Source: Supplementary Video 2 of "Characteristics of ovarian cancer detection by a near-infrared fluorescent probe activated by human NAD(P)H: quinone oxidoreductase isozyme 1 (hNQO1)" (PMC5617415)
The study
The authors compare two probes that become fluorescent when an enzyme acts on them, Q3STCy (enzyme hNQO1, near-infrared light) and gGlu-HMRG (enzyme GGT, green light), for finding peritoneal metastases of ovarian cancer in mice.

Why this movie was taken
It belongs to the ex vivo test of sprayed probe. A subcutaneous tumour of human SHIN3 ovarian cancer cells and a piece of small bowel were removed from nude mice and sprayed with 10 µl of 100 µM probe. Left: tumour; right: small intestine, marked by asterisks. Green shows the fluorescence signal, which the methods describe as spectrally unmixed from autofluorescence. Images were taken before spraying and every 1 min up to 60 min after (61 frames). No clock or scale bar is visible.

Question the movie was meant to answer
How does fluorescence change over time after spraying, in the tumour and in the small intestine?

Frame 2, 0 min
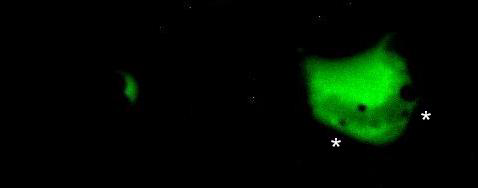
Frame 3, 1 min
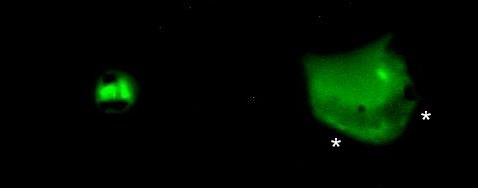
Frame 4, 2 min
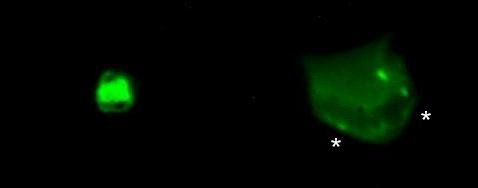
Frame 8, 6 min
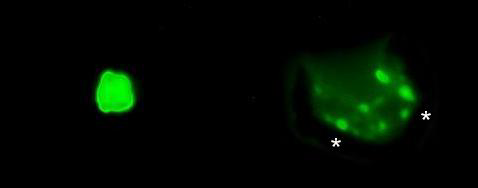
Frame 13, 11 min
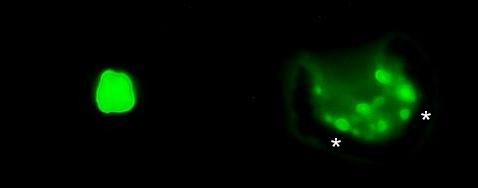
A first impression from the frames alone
In both tissues, places dark at first become bright: bowel spots become foci and the dark tumour becomes the brightest object. Seen: four clear dark spots interrupt the bowel's first glow, and foci grow at those sites within minutes. The tumour follows the same rule: it is dark except for a crescent, then shows sharp-edged dark patches at 1 min that fill in. Not every focus obeys it, because the earliest bowel focus (1 min) shows no clear dark spot beforehand. Inference: the notes invoke droplets on the bowel, but one cause may serve both tissues. Either thick probe liquid masks signal before feeding conversion, or unmixing first assigns these pixels to another component, or to none, because of glare, sensor overload or mixed spectra. In the second case, part of the apparent onset is a switch in assignment and the dark areas were never free of signal. The first bright map would then be partly a map of where unmixing worked.

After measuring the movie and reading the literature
Four dark bowel spots turn bright after spraying
Just after a fluorescent probe is sprayed on, four spots on one piece of bowel and most of one tumour look dark and then brighten within minutes; the cause is untested, and sprayed liquid plus image processing is a likelier reason than new biology.

The test that would settle the cause cannot be run: there are no raw spectra, bright-field images or control probe. What follows concerns one bowel piece and one tumour.

The first reader saw correctly. In the first image after spraying, an automatic search finds eight dark minima on the bowel. The four deepest become bright foci within about 3 pixels; the four shallowest do not. Their centre-to-surround ratios go from 0-0.54 at 0 min to 1.94-2.84 at 6 min, without drift. In the tumour, 80% of the later area is near black at 0 min, 15% at 1 min and none at 2 min.

This is not a rule for the tissue. Only 4 of 15 foci were dark first. Elsewhere, places relatively bright at first tend to stay so (Spearman 0.66), and the earliest focus was never dark.

The strong green bowel glow at 0 min seems largely to be display stretch: hot pixels are about 7-13 times their steady value then, and the authors' bowel curve has no early burst. Hot pixels are white and might be scaled separately. Ratios within a frame survive a linear stretch, so the holes belong to the processed image.

Their cause is inferred. My best reading, a little under even odds, is sprayed drops: dim at first because unconverted probe is dim and a wet surface spoils the signal, bright later because more probe is there. Compact shapes and short-lived sharp edges fit. A halo around the tumour, which I first counted as liquid, does not: it grows with brightness and its early edge matches the later one.

The reader's idea that strong signal was already present but assigned elsewhere fares less well. None of 212 tumour pixels dark at 1 min jumped to its plateau; they passed about a third, two thirds and 86% of it over the next three minutes. A simple enzyme delay fits that ramp. Distortion from the stepped filter stays open: across 15 foci, the darker the start, the faster the rise (Spearman -0.64), as it predicts, but so do drops with more probe.

The other movie shows no dark tumour face and 1 marginal reversal in 14 bowel minima, with another probe and other tissue.

The paper reports the tumour's early rise but not the spots. The nearest paper I opened discusses uneven dilution in pooled fluid. What is left as new is a description of four spots in one movie, most likely ordinary.

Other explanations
1. Enzyme onset delay only, no masking (about 20%). For: 0 of 212 tumour pixels dark at 1 min jump to plateau in one step; they pass 32%, 65%, 86% of their frame-12 level at frames 4, 5, 6. Against: does not alone explain compact holes darker than the surrounding glow, nor sharp edges.
2. Stepped filter scan: signal rising during the scan distorts the spectrum, so fast sites are assigned to autofluorescence (about 15%). For: filter stepped 500-600 nm, several seconds per image; across 15 foci, the darker at frame 2, the larger the later step (Spearman -0.64, p = 0.01), though a drop holding more probe predicts the same. Against: focus (382,75) came up early yet was never dark.
3. Unmixing switch hiding an already strong signal (about 12%). For: exact zeros, sharp edges. Against: ramp in 212 of 212 dark tumour pixels, no single-step jump above 80% (display scale may be non-linear). Overload by dye is unlikely at constant exposure; glare overload is not excluded.
4. Mucus, debris or gut content that later takes up probe (about 8%): untestable.

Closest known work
Nearest opened: PMC5239463 (passages read): same group, sprayed gGlu-HMRG on bowel with metastases; discusses uneven dilution in pooled fluid and slow spectral imaging. What differs: the passages returned do not describe dark sites becoming bright. Left as new: only the description of 4 spots and one tumour face in one movie.
PMC5617415 (source, opened): mean curves, no spot-level account.
PMC5503628 (opened, passages): sprayed SHIN3 tumours, rinsed before serial imaging with a filter camera; no such spots in passages.
PMC6267600 (opened, passages): probe dropped on excised tumours, imaged each minute; concerns temperature and freezing; no such spots in passages.
PMC7474423 (not opened, abstract opening only): glare alters hyperspectral data on colour charts.

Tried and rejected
Drift: zero. Chance overlap of holes and foci: unlikely, with the selection caveat. General darker-first rule across bowel: rejected outside the four sites, though among the 15 foci darker ones did end with higher contrast (Spearman -0.58, p = 0.02). Liquid-cap rim on the tumour: withdrawn. Autofluorescence in red/blue channels: compression texture only. First tumour box (x 45-110) cut off the tumour; its values in checks are not used, and the tumour contours in a check were cropped. Absolute gain correction: not used, because some hot pixels clip and they may be scaled separately. Searches on stepped-filter timing errors and glare in unmixed fluorescence gave no direct match.

